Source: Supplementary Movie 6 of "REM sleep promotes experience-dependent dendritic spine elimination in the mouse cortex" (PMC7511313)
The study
The authors use two-photon imaging in about 1-month-old mice to ask whether sleep, and particular sleep stages, play a part in the remodelling of dendritic spines and the activity of layer 5 pyramidal neurons after sensory deprivation or fear conditioning, in visual cortex and frontal association cortex (FrA).

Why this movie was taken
It compares dendritic calcium in FrA between brain states. Apical tuft dendrites of layer 5 pyramidal neurons express the calcium sensor GCaMP6s (shown in grey, brighter when calcium rises). The mouse is head-restrained and imaged through a thinned-skull window, about 60 µm below the brain surface, at about 1 frame per second. State was scored from EEG/EMG. Segments of about 40 s each from quiet awake, NREM sleep and REM sleep are shown one after another, with the state printed top left. The printed clock runs from 00:00 to 01:55, apparently min:s, across the joined segments. The three circles mark small bright structures used as references to check that the focal plane is the same. Scale bar 10 µm.

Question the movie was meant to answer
Does calcium activity in these dendrites differ between quiet awake, NREM sleep and REM sleep, and if so how?

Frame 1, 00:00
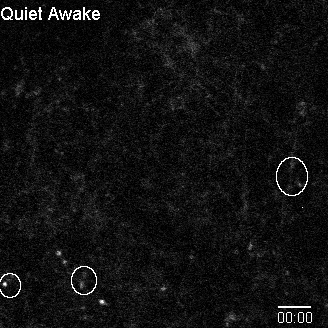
The apical tufts of layer 5 pyramidal neurons, about 60 µm below the surface of frontal association cortex, are close to resting calcium as this quiet-awake segment opens. Almost no dendrite stands out: the field holds only faint, diffuse patches and a few dim linear traces. GCaMP6s is weakly fluorescent at resting calcium, so silent branches can be present yet nearly invisible. The few compact bright spots, some inside the reference circles, could be small structures with steady fluorescence or local calcium signals; one frame cannot separate these.

In other work, tufts in superficial cortex receive long-range cortical and thalamic input on their spines. When enough input coincides, or when somatic spikes propagate back, NMDA receptors and voltage-gated calcium channels open, and calcium rises along a stretch of branch. Such dendritic spikes can drive plasticity at nearby spines. Dendrite-targeting interneurons restrain them, while acetylcholine and noradrenaline, whose levels change between waking, NREM and REM sleep, tune both excitability and inhibition.

The recording asks whether these state changes alter how often, and in how many branches, tuft calcium rises. GCaMP6s decays over roughly a second or more, so imaging near 1 Hz should catch large events but not individual spikes. This quiet frame is only a starting point, not yet a measure of waking activity.

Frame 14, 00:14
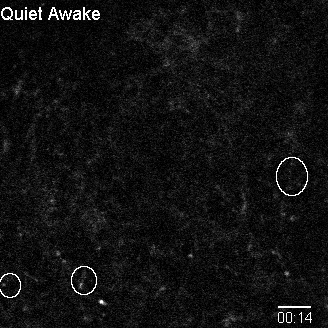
Through this stretch of quiet waking, the layer 5 tufts stay mostly near resting calcium, broken by weak, brief and local rises. A short stretch of process lower left brightens at 00:02 and is faint again by 00:04. A thin oblique process nearby shows faintly at 00:06 and is gone by 00:09, when a short segment at the far right edge and a few spots along the bottom are lit instead. None spreads across the field, so different branches seem to be active at different moments. Probably a few synaptic inputs or occasional spikes raise calcium in single branches without triggering large, widespread dendritic spikes, though sampling near 1 Hz could miss the peaks.

The compact spots now separate: the one just beyond the middle circle stays bright, suggesting steady fluorescence. The spot in the left circle persists to 00:09 but has faded by 00:12, from falling calcium or a slight local shift in focus; the other landmarks argue against a large one.

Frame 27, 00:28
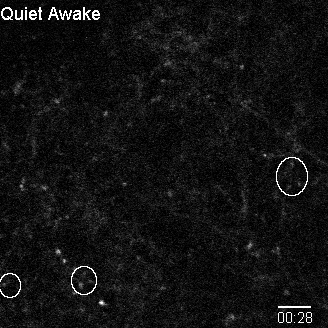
Layer 5 tufts break their waking quiet twice in this stretch, each time along a recognisable length of dendrite. At 00:15 an oblique upper-central branch, dark a second earlier, fills along about 20 µm and is nearly gone by 00:16. At 00:19 a much longer dendrite lights for nearly 60 µm, descending from left of centre and then bending toward the lower middle. At 00:21 its lower half is still traceable, and by 00:22 it has returned to rest, a decay of about two seconds that suits GCaMP6s. Calcium rising over so long a stretch between samples fits a dendritic spike or back-propagating somatic spikes better than input at one synapse, so waking tufts do produce extended events, though dim ones.

Two neighbouring spots beside the middle circle peak together at 00:19, dim at 00:24–00:26 and brighten again at 00:28, so they may belong to one branch and share its calcium signal. A spot near the lower right is brightest at 00:17–00:18. The steady spot beyond the middle circle keeps its place and brightness, which argues against a focus shift as the source of the dendritic rises.

Between events most branches stay near rest, probably because modest synaptic drive is held in check by dendritic inhibition; the movie does not measure either one.

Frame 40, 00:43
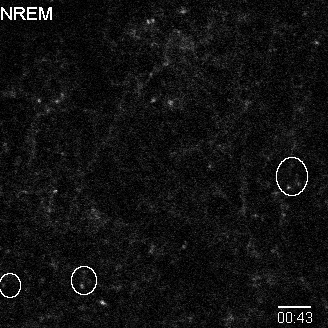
Tuft calcium rises along recognisable stretches of dendrite again, once late in quiet waking and once as the NREM segment opens. At 00:35 a branched process near the top brightens along about 25 µm, with a shorter arm beside it. It is as bright as the longer waking dendrite of 00:19, was dark at 00:34, and only spots remain by 00:36, so the event lasts about a second.

In NREM, at 00:38, a short upper-central segment is bright, and a thin angular process at the upper left is outlined with a continuation running toward it, several tens of micrometres in all. Lighting together, they may be parts of one tuft. By 00:39 they have mostly dimmed; at 00:41 a neighbouring oblique stretch carries bright spots, and by 00:43 mostly scattered spots remain. Rises this extended probably reflect local dendritic spikes or back-propagating somatic spikes, which tuft imaging alone cannot separate.

The spot beyond the middle circle persists across the join, but the two neighbouring spots beside that circle disappear, so the plane is similar rather than identical. So far, NREM activity is still sparse and brief, with no clear difference from waking.

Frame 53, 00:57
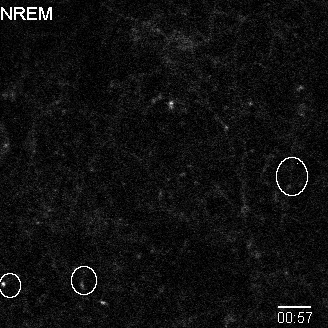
Layer 5 tufts stay in a low-calcium regime as NREM continues, with activity confined to small spots and no strong rise along a branch like the one late in waking. A small cluster left of centre brightens at 00:45 and is back near background by 00:47, consistent with a brief local calcium entry. A patch at the left edge rises around 00:53–00:55 and is dimmer by 00:57. Long, thin processes, including a near-vertical one right of centre, remain faintly outlined, probably by resting GCaMP6s fluorescence rather than sustained activity.

In other work, NREM slow waves alternate cortical firing with silence, and spindles can accompany dendritic calcium rises. No field-wide synchrony appears here, but sampling near 1 Hz would blur such rhythms. Low noradrenergic and cholinergic tone probably helps keep tufts below threshold.

The left-circle spot reappears at 00:57 as the right-circle spots are faint, while the spot beyond the middle circle holds steady, so the focal plane seems broadly unchanged. NREM still looks no more active than waking.

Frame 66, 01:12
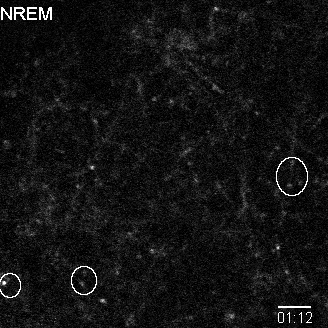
Calcium drifts up across the field for several seconds of NREM, then one layer 5 tuft branch shows a large rise along its length. From 01:02 the diffuse signal climbs, peaking at 01:06. The lower part of the far-right dendrite and the near-vertical process carry extra spots at 01:05, and an oblique process curving from the upper-central patch down to the near-vertical one stands out at 01:06. At 01:07 another dendrite, running obliquely from the same patch toward the lower left, lights along roughly 60 µm, as long as the waking event at 00:19. It was dark at 01:04 and had faded by 01:08 to scattered spots.

Calcium rising along so much of the branch between samples fits a regenerative dendritic spike or back-propagating somatic spikes better than input at one synapse. The diffuse rise may reflect many small inputs arriving together; in other work, dendritic calcium increases and synchronises with spindles (PMC5612962), but no EEG trace is shown here. The left-circle spot also brightens in this period and the field moves by a fraction of a micrometre, so a slight focus change may contribute.

A short segment beside the near-vertical process brightens at 01:09 and dims by 01:12, when an oblique upper-central stretch is faintly lit. NREM thus permits branch-scale events, as waking did, but they remain rare.

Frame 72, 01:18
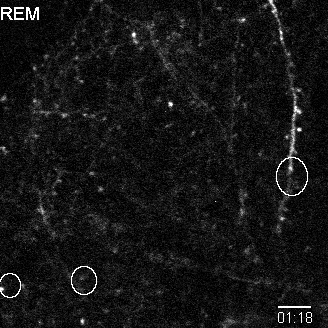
Layer 5 tufts enter the REM segment with calcium rising in several branches, after a nearly silent end to NREM. At 01:13 a curved branch at upper left brightens along roughly 25 µm, but by 01:14 it has faded, and 01:14–01:16 is the quietest stretch so far. At 01:17, already in REM, an upper-central branch and a long process curving down toward the near-vertical one are lit. By 01:18 these have dimmed, while the far-right dendrite, barely visible a second earlier, fills along about 70 µm, revealing spines on its shaft. Such an extended rise suggests a dendritic spike or back-propagating somatic spikes, with calcium reaching spines where it could drive plasticity.

High cholinergic tone in REM, known from other work, may raise tuft excitability. The segments are joined, so this is not a timed transition. The imaged plane also differs: the field is displaced by about 1.3 µm, the spot beyond the middle circle is lost, and new steady spots appear at the left edge. Some newly visible branches, and part of the higher diffuse signal, could therefore come from the change of plane. The lower far-right dendrite is a fairer test, because its resting outline is traceable in waking, NREM and REM, and its rise at 01:18 occurs within REM.

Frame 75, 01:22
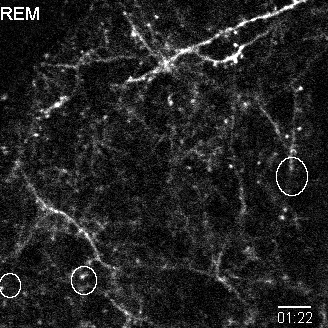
Several layer 5 tuft branches now carry high calcium at the same time, the broadest activity so far in this movie, and it builds in steps. The far-right dendrite had largely dimmed by 01:19. At 01:20 a first, weaker wave appears: about 25 µm of that dendrite relights, the near-vertical process brightens with a spot at its lower end, and a lower-left patch and part of an upper process are lit. By 01:22 a dendrite runs brightly for about 60 µm from the top edge, through a crossing or branch point at upper centre and a little beyond it, with a spiny offshoot beside it. A long lower-left branch and a forked lower-right process are lit too, and diffuse neuropil signal has risen.

Such near-coincidence probably reflects shared input or back-propagating spikes reaching several branches; whether they belong to one neuron or several cannot be told. The rise at 01:20 hints that drive was already building before the peak.

The left-circle spot dims as the middle one reappears, so a small focus shift may help reveal some branches, but the field does not move measurably and the near-vertical process and central spot keep their places, making it unlikely to explain the whole surge.

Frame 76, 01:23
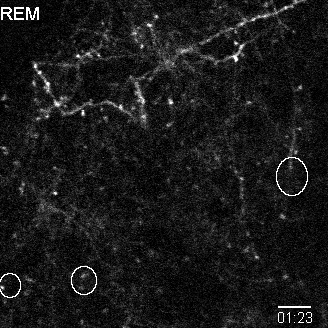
The broad REM surge is subsiding, but layer 5 tuft calcium has not simply returned to rest, because a different set of branches is now bright. The long upper dendrite has dimmed but can still be followed, and its offshoot keeps most signal around a spine-bearing bend. The diffuse neuropil signal has also dropped, consistent with calcium being pumped out and buffered. Meanwhile an angular process at upper left, about 35 µm long, and a short segment descending near the upper dendrite's inner end have brightened. Activity thus probably recruits branches in overlapping succession, through staggered synaptic drive or separate dendritic spikes.

The lower-left and forked lower-right dendrites are almost lost within about a second, fast for GCaMP6s after a large rise. A small focus shift may therefore have swapped some branches in and out of view, although the near-vertical process and central spot hold their places.

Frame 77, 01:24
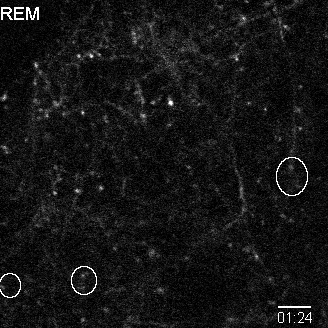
The REM surge is now ending: calcium has fallen in nearly all the layer 5 tuft branches that were active a second ago, and no comparable set has replaced them. The long upper dendrite is barely traceable, and its spiny bend is reduced to a dim spot. The angular upper-left process has broken into faint fragments, while the short descending segment keeps a weak trace. Calcium pumps and buffering probably drive this decline once spiking stops.

Along the upper-left branches, compact spots outlast the shaft signal, perhaps spines retaining calcium or structures with steadier fluorescence.

The near-vertical process is modestly clearer, down to a bend toward the lower left, suggesting a small local rise. However, the left-circle spot is almost lost, so a slight focus shift may exaggerate both this gain and the unusually fast GCaMP6s fading. Spots at unchanged positions argue against a large shift.

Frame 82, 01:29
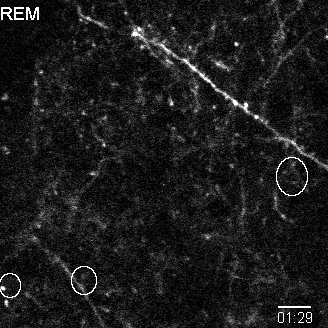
Layer 5 tuft activity in REM drops into a lull of about four seconds, then one dendrite produces the longest single calcium rise so far. From 01:25 to 01:28 most branches sit near rest, with only short segments flickering, including the lower far-right dendrite, and the near-vertical process staying weakly lit. By 01:29 a long dendrite crossing from upper centre to the right edge is bright along about 70 µm, with small protrusions, probably spines, lit along its shaft. It was not distinguishable one second earlier. It outreaches the upper dendrite of 01:22 but is no brighter, and far less of the field joins in. Calcium filling so long a stretch within one sample favours a dendritic spike or a burst of back-propagating somatic spikes over scattered synaptic entry; its origin is unresolved.

Its outer end follows the faint oblique process outlined near the right circle in waking, at 00:28, so this may be a waking-visible dendrite now strongly active.

Fainter processes at upper right, lower left and below the right circle appear together with it, again suggesting shared drive. The left-circle spot brightens, so a slight focus change may unveil some of these, but the field does not move, so a real calcium surge remains the likelier explanation for the main dendrite.

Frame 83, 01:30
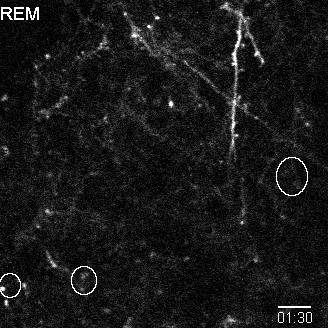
Layer 5 tuft calcium passes its peak in one dendrite as a different one surges, so REM activity here is branch-selective rather than a single shared rise. A dendrite indistinguishable a second ago now fills along about 45 µm, running down from a fork near the top edge. A side branch of roughly 15 µm is lit with it, and small side protrusions, probably spines, are bright along the shaft. The pair probably share one regenerative event, such as a dendritic spike invading both arms or back-propagating spikes.

The long oblique dendrite it crosses has dimmed strongly but remains traceable on the same course. That mismatch in timing suggests separate neurons or independently spiking branches, and weakens a common drive reaching every branch together.

The fading is quick for GCaMP6s and the central spot has brightened, so a slight focus change may exaggerate the exchange; steady left-circle and left-edge spots argue against a large one.

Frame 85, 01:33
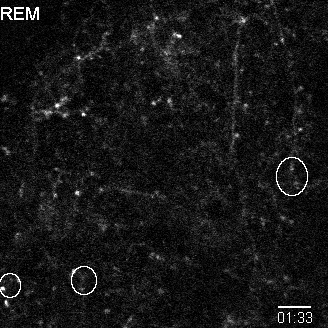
Calcium is being cleared from the forked layer 5 tuft dendrite after its large REM event. Most of its shaft signal is gone by 01:32, and the rest fades more slowly, leaving a thin outline along the same course at 01:33. Its side branch is almost lost by 01:32, and the oblique dendrite it crosses by 01:33. Pumps and buffers probably drive this recovery, with no new spike refilling these branches.

Spines now separate from their parent shaft. One low on the dendrite stays brighter than the shaft throughout, while another, higher up, brightens at 01:32 as the shaft falls and dims by 01:33. The second probably received local synaptic calcium entry, since spillover from the shaft should have declined with it.

A winding, spine-lined upper-left branch, already faintly lit at its upper end at 01:30, fills along about 35 µm at 01:32, then breaks into bright spots. It is not the angular process of 01:23, whose course it crosses. Its lower part matches the curved branch that rose in NREM at 01:13 and is lit again at 01:22, so this dendrite can be recruited in both sleep states. The right-circle spots reappear and the central spot dims, so a slight focus change may contribute.

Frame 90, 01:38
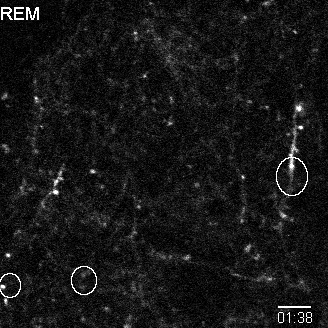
Layer 5 tuft calcium in REM passes through another lull and then returns in separate branches. As the winding upper-left branch fades, the angular process is weakly outlined at 01:34, and a dendrite beside it descending along the left carries signal for about 30 µm. This dendrite stays lit at 01:35, then breaks down into faint spots. Its gradual fall is closer to normal GCaMP6s decay than the earlier one-second losses.

By 01:38 the far-right dendrite is bright along about 20–30 µm, after only a faint trace a second before. It is the branch that filled along 70 µm at 01:18, so REM re-engages it, this time over a shorter stretch. A compact site at its upper end had brightened alone at 01:35, possibly a spine receiving synaptic calcium entry, before site and shaft are bright together. This suggests, but cannot show, local input preceding a dendritic spike.

A short spotty lower-left segment also lights, and a thin lower process running toward the far-right dendrite's lower end is faintly traced at the same moment. The steady left-circle spot argues against a large focus shift, although the right-circle spots fade after 01:33.

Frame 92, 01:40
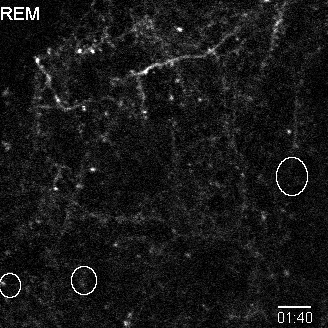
Layer 5 tuft calcium in REM passes from one dendrite to a group of others within two seconds. At 01:39 the far-right dendrite dims in its lower part while a stretch above it, up to the top edge, becomes traceable. This may be calcium rising later in that part of the branch, and by 01:40 only a faint line remains.

By 01:40 an upper dendrite is bright along about 40 µm, with a descending side branch of roughly 12 µm. The angular upper-left process is lit too, along with neighbouring spots, probably spines. None stood out a second earlier, favouring dendritic or back-propagating spikes over single-synapse input.

The angular process and the descending segment also lit together at 01:23 and, more weakly, in NREM at 00:38, so they are probably parts of one neuron or share input, and their joint activity is not confined to REM. The upper dendrite follows the inner part of the one lit at 01:22 but lies about 4 µm from it farther out, so it may be a neighbouring branch. The field shifts by about 1 µm between 01:39 and 01:40, so a change of plane may have helped reveal this set; no such shift accompanied 01:22–01:23.

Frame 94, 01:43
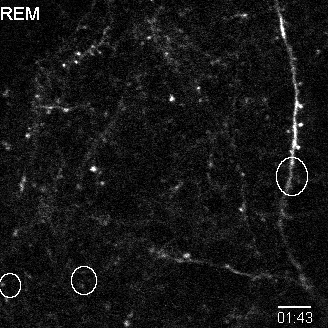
Layer 5 tuft calcium falls back in one REM group, then the far-right dendrite fires its most extensive event so far. By 01:42 the upper dendrite and its side branch are only faint outlines, and the angular upper-left process is nearly lost. A second later the far-right dendrite is bright for roughly 60 µm from the top edge and fainter for another 30 µm, after little shaft signal at 01:42. This is its third large rise in REM, so the state repeatedly re-engages the same branch.

Several spines are as bright as the shaft. One was already weakly lit at 01:42, which hints at synaptic input before a dendritic spike or back-propagating spikes filled the branch.

A lower process about 45 µm long lights simultaneously and runs toward the dendrite's lower end; it may be a branch sharing the event, though no junction is clear. The left-circle spot dims, so slight refocusing may add to the change, but the spot left of centre holds.

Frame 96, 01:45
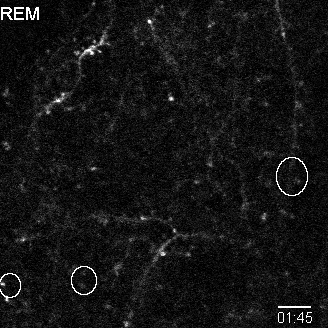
Layer 5 tuft calcium clears from the far-right dendrite over two seconds while new REM events begin elsewhere. By 01:44 its lower stretch and the adjoining lower process are almost lost, while the upper shaft is dimmer and one spine outshines it, perhaps through slower clearance or continued synaptic entry. Only a faint outline remains at 01:45.

The winding upper-left branch then fills along about 35 µm, its upper bend densely lined with bright spines. It last filled at 01:32 and is distinct from the angular process lit at 01:23 and 01:40, which stays near rest now. The two branches cross within a few micrometres of each other yet rise at different moments, so they probably belong to different neurons or spike independently.

A three-armed lower-central dendrite, barely hinted at before, lights simultaneously over roughly 70 µm in total. If its meeting point is a true branch point, one dendritic spike or back-propagating spikes probably invaded all the arms. The field has not moved since 01:40, so these rises are unlikely to come from refocusing alone, and REM keeps recruiting both repeat and new branches.

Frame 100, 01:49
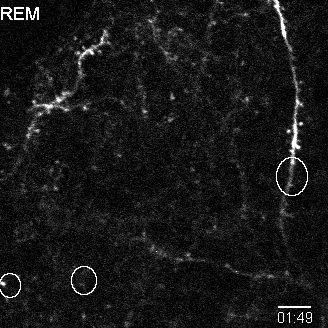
Layer 5 tuft calcium keeps moving between branches in REM, ending with a fourth large rise in the far-right dendrite. From 01:45 to 01:47 the branched lower-central dendrite stays active: its left arm becomes traceable almost to the left edge, while its lower arm shrinks to a stub. The arms may hold calcium independently, although the dim left-circle spot at 01:46 allows a focus contribution. Its signal is nearly gone by 01:48.

The winding upper-left branch stays lit through 01:47. At 01:47 the angular process that crosses it rises again, together with its arched continuation and the descending segment, the same set as at 01:23 and 01:40. By 01:48 this has faded and signal is concentrated in a short level stretch near the crossing. The winding branch dims at 01:48 and brightens again at 01:49, suggesting renewed spiking on its own schedule.

By 01:49 the far-right dendrite is lit for nearly 80 µm, strongest in its upper half, with bright spines. Two spine-like spots preceded the shaft rise, consistent with synaptic input before a dendritic spike or back-propagating spikes. The lower process lights with it, as at 01:43, strengthening the case for a shared neuron or input; the left-circle spot is bright this time, weakening the focus explanation.

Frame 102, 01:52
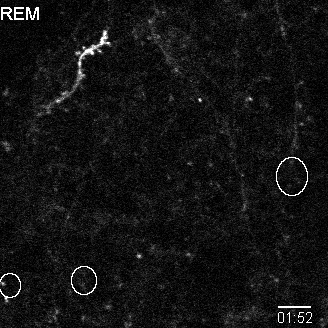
Calcium is clearing from the far-right layer 5 tuft dendrite while the winding upper-left branch stays high, so the REM events of these two branches run on separate time courses. The far-right shaft dims strongly by 01:50, and by 01:52 only a broken outline remains. One spine still outshines the shaft at 01:50 before fading, again suggesting slower clearance or extra synaptic entry. The lower process that lit with it is almost gone by 01:50.

The winding branch holds its signal for three seconds, and its upper, spiny part is brighter at 01:52 than at 01:49. Slow GCaMP6s decay alone would not produce that gain, so repeated dendritic or back-propagating spikes probably keep refilling it. The level stretch crossing it is lost by 01:50 and the far lower-left continuation fades, so the calcium signal becomes concentrated nearer the spiny bend.

The left-circle spot stays bright until 01:50 but dims by 01:52, so slight refocusing may affect only the last step.

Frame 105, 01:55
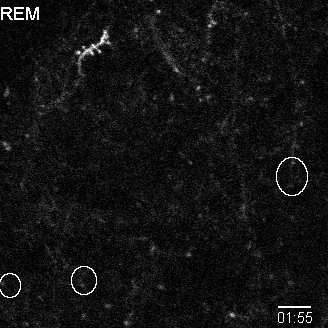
The winding upper-left layer 5 tuft branch is finally clearing its calcium as the REM segment ends, and it does so unevenly. The whole branch stays high through 01:53; its lower-left stretch then fades at 01:54 and is only a faint trace by 01:55. The spiny bend dims more slowly, and several spines now match or outshine the thinning shaft. Local synaptic entry or continued spiking confined to that stretch probably sustains it, though slower spine clearance could contribute, as could a small focus change, since the left-circle spot is lost at 01:55.

Elsewhere, activity is weak: the outer part of the upper dendrite seen at 01:22 is faintly retraced at 01:53, the far-right dendrite at 01:54, and an oblique upper-central stretch brightens modestly at 01:55.

Across these segments, waking and NREM tufts showed a few brief branch-scale events each, whereas REM brought larger, more frequent and repeated ones, often reaching spines. That fits a REM-favoured window for spine plasticity, but one field with about 40 s per state, and a plane that shifted at the start of REM, cannot establish it.

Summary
Layer 5 apical tufts turn synaptic input and spikes into calcium signals, which GCaMP6s reports along branches and in spines. In quiet waking, tufts stayed near resting calcium, with brief rises along about 20 µm at 00:15, nearly 60 µm at 00:19 and 25 µm at 00:35. NREM (by 00:38) was similarly sparse: a weak multi-part rise at 00:38, a diffuse rise over 01:02–01:06, about 60 µm of dendrite at 01:07 and a short branch at 01:13.

From 01:17, in REM, large rises came every few seconds, with a clear lull at 01:25–01:28. Activity built at 01:20 and was broadest at 01:22. Then came a 70 µm dendrite at 01:29, a forked one at 01:30, and the far-right dendrite at 01:18, 01:38, 01:43 and 01:49. Two crossing upper-left branches took separate turns: an angular one (01:23, 01:40, 01:47) and a winding, spiny one (01:32, 01:45–01:47, 01:49–01:55). Such extended events probably reflect dendritic spikes or back-propagating somatic spikes. In awake visual cortex, branches of one tuft mostly fire together (PMC6974354), so branches taking turns here may belong to different neurons.

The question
Yes, in this field dendritic calcium activity is clearly higher in REM than in quiet awake or NREM sleep. REM rises are larger, more frequent and spread over more branches; the area raised above each state's own resting level is roughly tenfold greater in REM in the typical frame. Waking and NREM look alike, with a few dim events each (00:15, 00:19, 00:35; 00:38, 01:07, 01:13). Frames 00:00 and 01:12 against 01:22, 01:29 and 01:43 show the contrast. The authors' companion movie of visual cortex shows the same jump in REM.

The movie answers partly. The field shifts by about 1.3 µm at the start of REM and by about 1 µm again at 01:40, and several reference spots change, so some branches and part of the higher diffuse signal may reflect a different plane. Focus cannot explain everything: the lower far-right dendrite has the same resting brightness in all three states, yet rises strongly only in REM, four times. One field, about 40 s per state and possible selection of segments leave generality and cause open.

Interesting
1. Some spines brighten before their shaft (01:42–01:43, before 01:49) or outlast it (01:30–01:33, 01:44). Synaptic entry may help trigger branch events, or spines may clear calcium more slowly. Confidence is low to moderate near 1 Hz. Fast imaging with a structural dye, plus local NMDA-receptor blockade, would test this.

2. The angular upper-left process and a descending upper-central segment light together in NREM (00:38) and again in REM (01:23, 01:40, 01:47), and the winding branch's lower part rises in both states (01:13, 01:32). REM may therefore amplify activity in branches already used in NREM. The recurrence is fairly certain; its meaning is speculative. Longer recordings aligned to EEG theta and spindles, then following spines on recruited and silent branches over days, would test it.

3. The spiny upper-left bend holds calcium from 01:49 to 01:55 while its lower-left stretch fades. This could reflect clustered input or inhibition confining spikes to one compartment. Confidence is moderate, because the left reference spot dimmed at the end. Volumetric imaging, with dendrite-targeting interneurons silenced, would separate these.

